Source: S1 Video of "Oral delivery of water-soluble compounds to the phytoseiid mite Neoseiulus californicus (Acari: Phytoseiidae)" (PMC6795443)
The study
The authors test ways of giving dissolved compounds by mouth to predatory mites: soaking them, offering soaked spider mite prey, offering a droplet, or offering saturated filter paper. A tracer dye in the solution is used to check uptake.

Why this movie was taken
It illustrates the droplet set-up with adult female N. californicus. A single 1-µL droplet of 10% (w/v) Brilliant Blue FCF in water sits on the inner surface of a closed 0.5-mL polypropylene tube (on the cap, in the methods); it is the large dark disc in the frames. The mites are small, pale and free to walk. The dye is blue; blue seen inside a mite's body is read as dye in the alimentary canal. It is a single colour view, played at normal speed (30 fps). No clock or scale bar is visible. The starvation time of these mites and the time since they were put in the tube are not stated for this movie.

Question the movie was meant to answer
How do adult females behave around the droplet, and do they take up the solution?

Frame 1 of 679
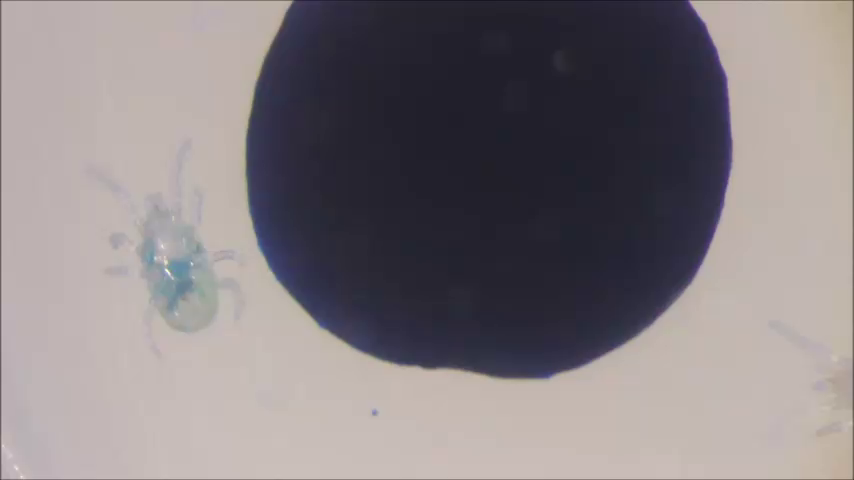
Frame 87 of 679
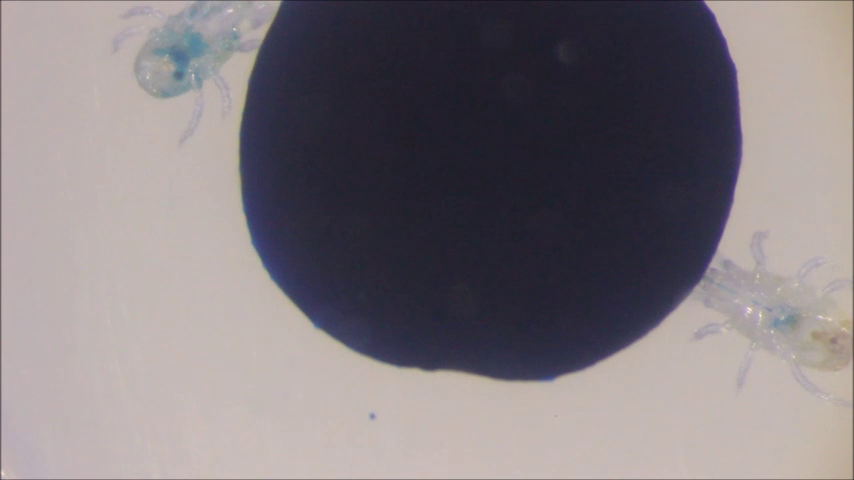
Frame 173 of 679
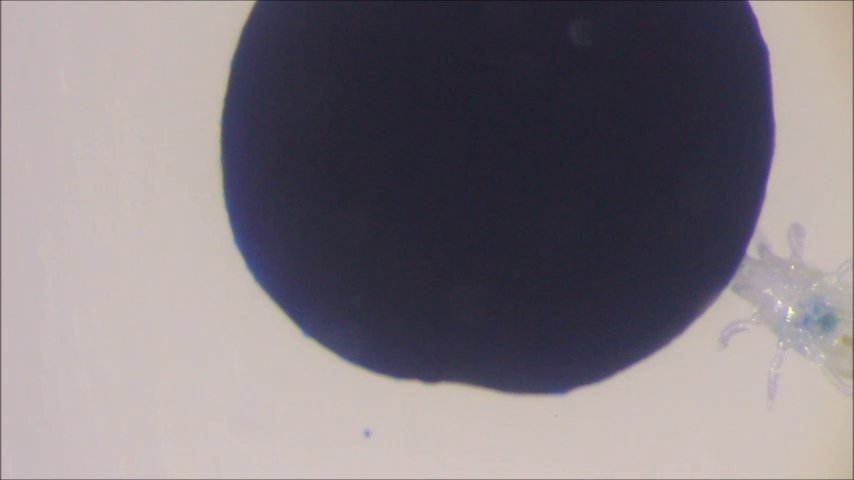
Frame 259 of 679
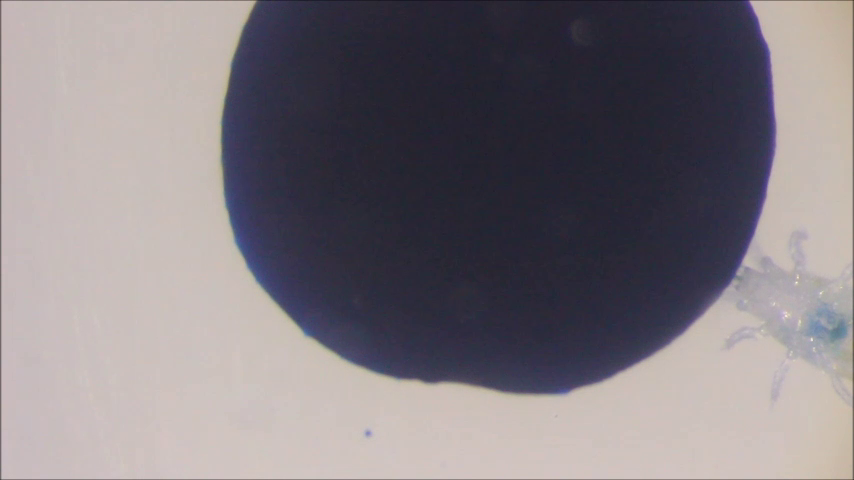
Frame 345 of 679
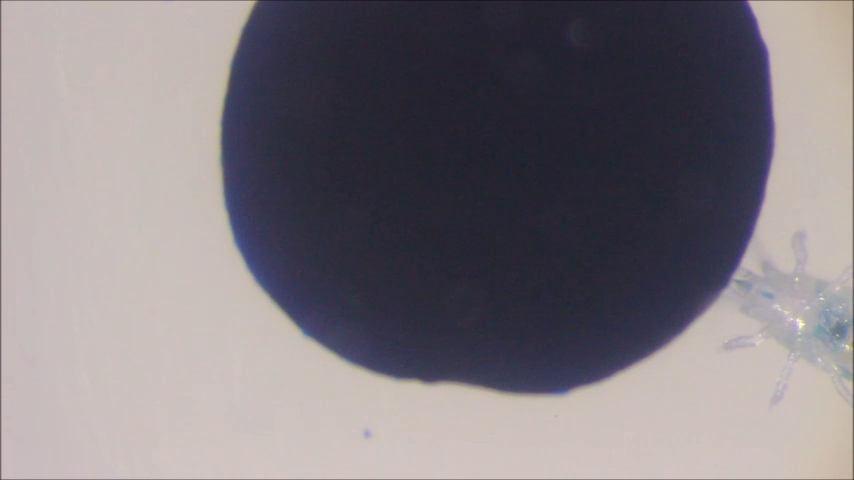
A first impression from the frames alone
Swallowing has two nested rhythms: fast gulps grouped into bouts, with the pump stopping while the mouth stays at the liquid. Seen: a dyed spindle behind the mouthparts fills and empties. From the notes, gulps run at about three to four per second in early bouts, and first dye entry to the end of the midline takes about 0.4 s. The front body then clears while the mouthparts stay at the edge. Established: mesostigmatid mites suck with a muscular pharynx. Inference: a fast pump rhythm is gated by a slower on/off control, since loss of contact cannot explain the pauses that occur at the edge. An intact, transparent mite with dyed water would give a direct readout of pharyngeal pumping, which the dye-uptake question of the study did not ask for.

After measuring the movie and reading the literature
A mite drinks in gulps, between short dabs
While drinking blue water, a tiny predatory mite swallows about three gulps a second in short bursts about 1.4 seconds apart, and in five of its eight clear bursts the mouth is seen to come away from the drop at the end, so most pauses do not show a pump switching off in the liquid.

The dye makes this mite's swallowing visible. A blue tip appears at the mouth at frame 35, swells into a spindle at 37, and reaches the end of the midline by 47, about 0.4 s later. Blue reaches the midgut around 59-61. I measured blue along the midline from the droplet edge at 15 fps.

Two time scales are seen in this one female. Within a bout, 8 of 8 intervals between boluses are 8-10 frames, or 3.0-3.75 per second. After a first short gap, bouts start about every 40 frames, roughly 1.4 s; the strongest spectral peak is 0.71 Hz. That regularity needs one weak contact near 222 to be counted; without it one interval is 84 frames. Clear boluses per bout fall from three to one. Scene 2 repeats the slow cycle with four mouth fillings, but most give one bolus, so it does not clearly repeat the nesting. S2 is too coarse.

The claim that the pump stops while the mouth stays at the liquid fails at 5 of 8 clear bout ends. There a gap or an empty grey wedge opens between droplet and mouth, and the body moves back by 13-49 px. In scene 2 the body retreats after 4 of 4 fillings, and mouth dye follows body position with r = -0.55, beyond any circular shift tried. Dye also clears from the mouth end first, which suggests, but does not prove, a lifted inlet.

Much remains open. Three of 8 bout ends show no resolved gap, and a bolus sits almost still at 115-123. At 169-173 and 323-337 the snout overlaps the droplet outline with no dye entering. The scene-1 shift test gave p = 0.056 for retreat and 0.5 for approach. Dye entry often coincides with the closest point, or with the start of retreat, rather than with first touch. So swallowing and rocking may be run by one programme. A top view cannot show whether the mouth tip is wet, and pumping of air leaves no trace; the cause is untested.

I read this as dab-and-gulp drinking in one, perhaps two, females. The source paper reports only colouring and survival. The nearest opened work is on mosquitoes, which pump at about 4 Hz and also in bursts; ticks show nested feeding waveforms. What is left as new is a direct bolus rate and dab interval in a phytoseiid mite, a modest addition of a known kind.

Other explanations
1. One programme drives both rocking and swallowing, so pumping starts near the closest approach and ends with withdrawal. For: dye entry at the turning point in several cycles, undyed snout overlap before it. Against: nothing decisive; pumping of air is invisible. About 0.25.
2. Central on/off control of the pump while the mouth stays wet (first reader). For: no resolved gap at 3 of 8 ends; a bolus sits almost still at 115-123; fairly even spacing. Against: the mouth canal empties; 5 of 8 ends show a gap. About 0.15 as main cause.
3. Focus, zoom or tracking artefact. Against: boluses travel in order along one line by eye, and the slow cycle recurs in scene 2 without zoom. For: blur at 275-307 may hide faint gulps. Below 0.05.
4. Filling or dislike of 10% dye shortens bouts. Gulps per bout fall from 3 to 1; one animal, untested. It modifies the others.

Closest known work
Nearest: PMC5861067 (opened in part), mosquitoes drinking under X-ray: continuous pumping about 4.0 Hz and a burst mode of single large strokes. Same: a few hertz, more than one mode. Differs: insect, two pumps, no body rocking in the passages read.
PMC7820320 (opened in part): electrical recordings of feeding ticks, episodes about every 2.5-20 s with faster waveforms inside. Same: nested timing in parasitiform acarines. Differs: attached blood feeding, fluid not seen.
PMC6957509 (opened in part): tick pharynx and valve model, sucking alternating with salivation; no rates in the passages read.
PMC10562343 (opened in part): mesostigmatid mouthpart hydrodynamics; pharyngeal pumping drives ingestion, earlier dye work by Wernz 1972 cited (not seen). No measured rhythm in those passages.
PMC5296638 (C. elegans bursts, opening only). Fly sip studies (openings only).
Left as new: a measured bolus rate and dab interval in one phytoseiid.

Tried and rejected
Axis search is unreliable where there is no dye, so the axis was interpolated there. Peaks at 205, 215, 231 and 287 occur with the mouth away, in the weak contact or out of focus, and were not counted as gulps. The scene-1 circular-shift test did not support approach at dye-on (p = 0.5) and was marginal for retreat at dye-off (p = 0.056); it includes a threshold flicker at 79-83. The Laplacian focus measure missed the visible blur at 275-307, so focus was judged by eye. S2 was too coarse. Searches found no published gulp rate for a predatory mite.

